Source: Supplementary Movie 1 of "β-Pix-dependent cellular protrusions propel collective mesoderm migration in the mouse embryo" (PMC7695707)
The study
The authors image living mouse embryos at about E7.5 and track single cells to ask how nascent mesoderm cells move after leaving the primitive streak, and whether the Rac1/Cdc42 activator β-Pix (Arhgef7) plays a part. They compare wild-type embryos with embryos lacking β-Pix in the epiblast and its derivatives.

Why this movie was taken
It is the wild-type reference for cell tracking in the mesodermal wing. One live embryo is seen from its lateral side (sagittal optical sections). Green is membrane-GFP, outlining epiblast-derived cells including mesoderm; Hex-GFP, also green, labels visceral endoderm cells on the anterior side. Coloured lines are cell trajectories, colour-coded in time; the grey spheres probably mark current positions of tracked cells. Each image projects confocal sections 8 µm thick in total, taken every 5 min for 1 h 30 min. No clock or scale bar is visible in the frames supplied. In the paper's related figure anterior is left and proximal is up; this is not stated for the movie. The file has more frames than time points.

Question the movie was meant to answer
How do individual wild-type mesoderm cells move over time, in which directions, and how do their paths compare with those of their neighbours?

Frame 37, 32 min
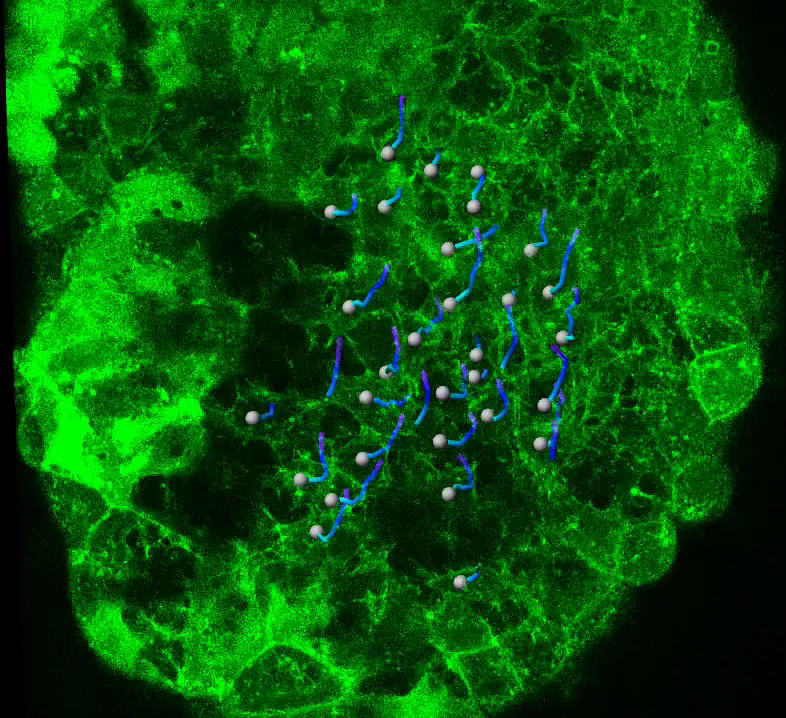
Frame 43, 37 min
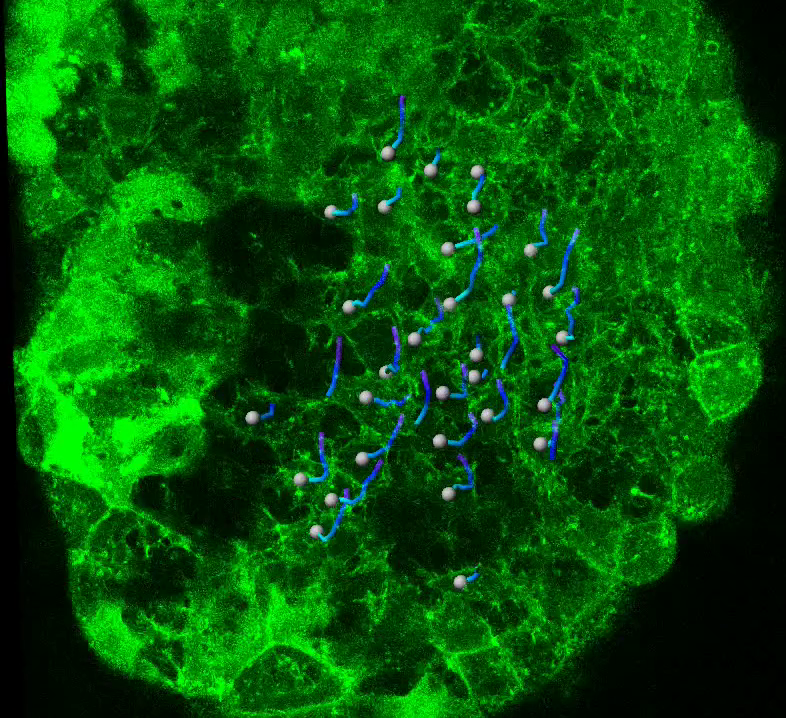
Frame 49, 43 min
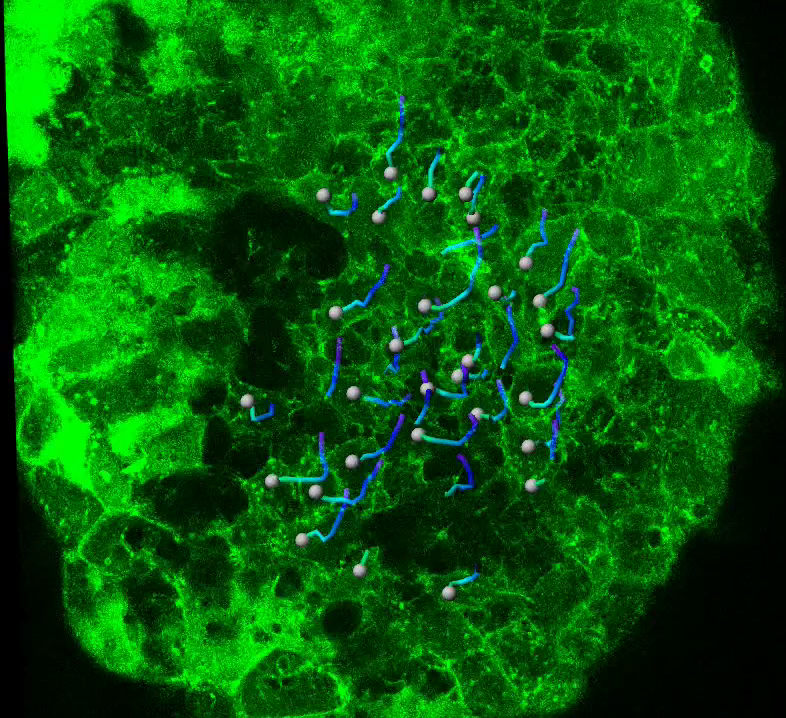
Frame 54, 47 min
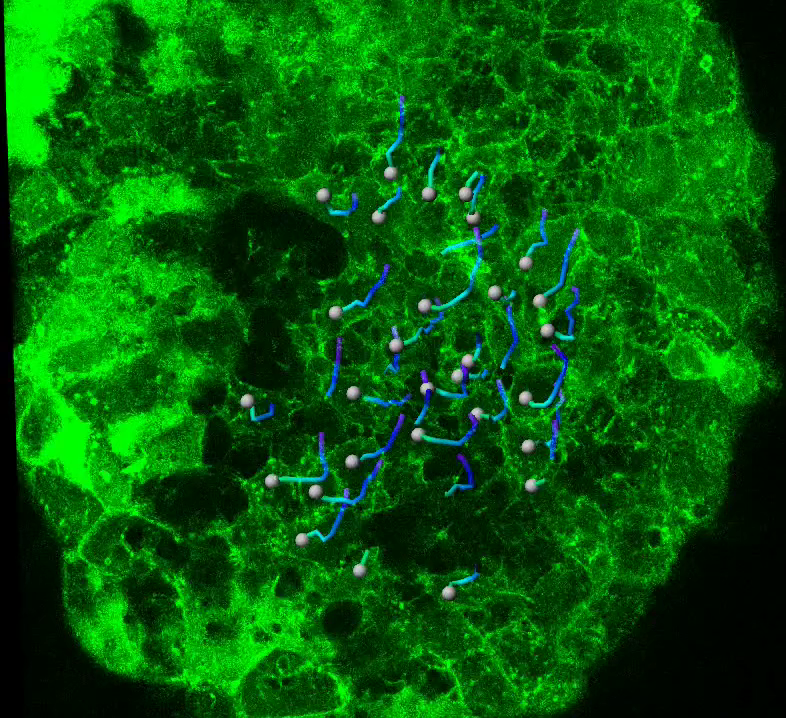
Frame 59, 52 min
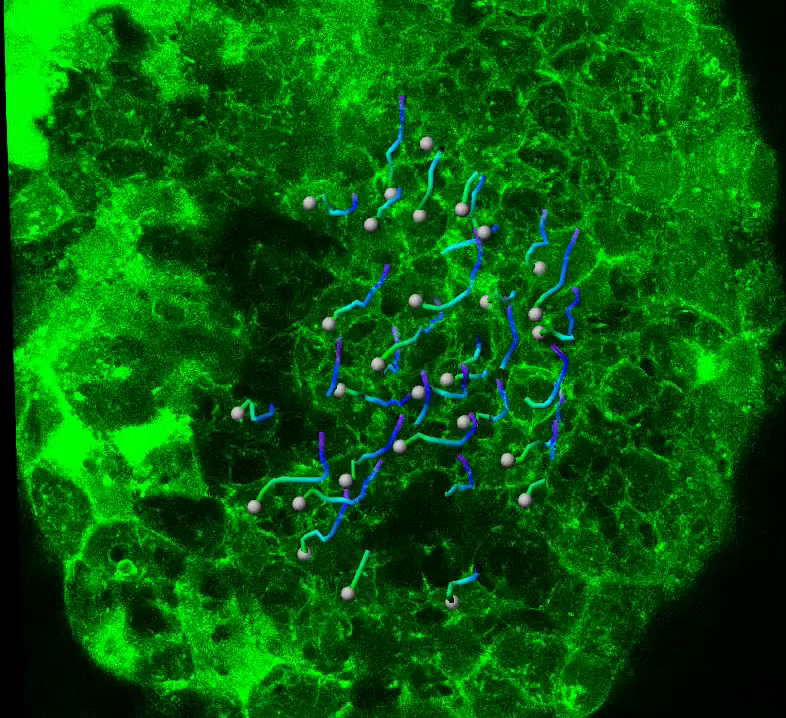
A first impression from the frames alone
A posterior surface cell bulges, becomes compact and bright, and its place is taken by a star of converging membranes. The frames show a membrane-outlined cell at this margin from early on. It is dome-like at about 30-37 min and irregular and strongly membrane-labelled at 41-47 min. From about 51 to 64 min a bright focus with radiating borders sits at nearly the same place. The notes treat the dome, the bright cell and the focus as separate events, but their shared position suggests one history. Inference: the cell may be reducing its exposed surface, as in extrusion, ingression or apical constriction with rosette formation, or it may have rounded and divided. Intercalation of epiblast-derived cells into the visceral endoderm is known at this stage, but a cell then leaving the layer would be less expected. A change of depth could link unrelated cells, so identity across the steps is not proven.

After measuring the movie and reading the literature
Surface cell probably divides, not sheds or sinks
One cell on the outside of a living mouse embryo seems to pinch into two similar lobes joined by a bright patch of membrane, which fits ordinary cell division better than the cell being pushed out or sinking in, although no DNA marker was there to prove it.

What could not be tested comes first. The movie has no nuclear or midbody marker and no z-stack, so division of this cell is inferred from shape. The evidence is one cell in one embryo.

The outer layer of the mouse gastrula at E7.5 mixes visceral endoderm with cells that came from the epiblast. The first reader saw a posterior surface cell bulge, turn compact and bright, and give way to a star of membranes, and suggested extrusion, ingression, constriction or division. The sequence is there, and division fits best.

The 104 frames hold 19 real images, 5 min apart. The cell has a sharp, bulging outline at 30-35 min. At 40 min it is one elongated bright body, indented on one side. At 45 min it is two lobes with nearly equal projected areas, about 1,510 and 1,540 px² by hand outline, against about 3,970 px² ten minutes earlier. They meet at a saturated waist, about 39 px wide against 64 and 56 px across the lobes. The star begins there and stays within about 25 px until 75 min, while the right lobe flattens into a polygon still visible at 90 min.

Several measurements do not help. Automatic segmentation leaked and showed neither compaction nor a split, and the waist is clear by width at 45 min only. The bright spot is saturated and, relative to the tissue, no brighter than another spot at 0 min. The lobes sum to about 77% of the mother, and the left one fades from view.

One other event in the movie gives a comparison. At the distal edge a large round cell at 0 min is followed by two smaller ones at 5 min, with a star-like contact that fades by 30-35 min. Its outlines were unequal and took in neighbouring signal, so it supports the pattern, not equal division.

Extrusion or ingression predicts one outline shrinking; here two lobes appear and one stays broad. A change of depth is the strongest rival, since this is an 8 µm projection and the embryo edge spreads. I put division at about 70%.

None of five other movies opened shows the sequence, and only two could test it. The examined parts of the source paper do not mention it. Divisions in this layer have been filmed earlier in development (PMC6553843); followed rosettes there arose by intercalation (PMC3274502). What remains new is one probable later example, in a cell probably of epiblast origin. Interest is low.

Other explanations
1. Different cells shown in turn by a change of depth (about 17%). For: embryo edge spreads, left lobe fades, 8 µm slab, 5 min gaps. Against: continuous place, small in-plane shifts, two matched lobes meeting at one waist. Not excluded.
2. Extrusion, ingression or apical constriction with a rosette (about 9%). For: hand outline shrinks about 17% from 35 to 40 min; borders radiate from the star; the left lobe disappears. Against: two lobes, not one shrinking outline; the right lobe remains a broad outer polygon to 90 min; no released cell seen. Ingression of the left lobe alone is not excluded.
3. Cell death (about 2%). Against: no fragmentation; a smooth flat cell remains.
4. Two already adjacent cells squeezed together, or Golgi/perinuclear membrane seen face-on (about 2%). Against: one outline at 35 min, and the spot appears between the lobes.

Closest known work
Nearest: PMC6553843 (opened, passages): live imaging of cell divisions in the embryonic visceral endoderm at about E5.5. Same: division in the outer endoderm of living mouse embryos. Differs: earlier stage, Fucci reporter. Left as new: one probable example at E7.5 in a green, probably epiblast-derived cell.
PMC3274502 (opened, passages): five rosettes followed live in the visceral endoderm, all formed by intercalation, none by division or apoptosis. Differs: earlier stage; here the star begins between two lobes, and the number of cells meeting was not counted, so it should not be called a rosette.
PMC8277579 (opened, passages): epiblast-derived endoderm intercalates into the outer layer, which explains green cells there; the passages read do not describe division after entry.
PMC5450328 (opened, passages): Hex-tdTomato endoderm imaging; division words returned nothing relevant.
PMC8854694 (not opened; abstract opening): apical epiblast daughters delaminate after division without ASPP2; different layer.

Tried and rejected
Automatic threshold segmentation (thresholds 90, 105, 120) leaked into surrounding tissue and showed no splitting or compaction; the areas used are hand outlines. Brightest-spot tracking lands elsewhere before 40 min and jumps to another vertex at 80 min, so it is used only for 45-75 min. Focus brightness is not used as evidence of accumulation: it is saturated and not above other spots relative to the tissue. The distal pair's areas are not used. No physical sizes are given because the movie has no scale bar. Movie 2's bright pair was rejected as a repeat because it is untraceable.

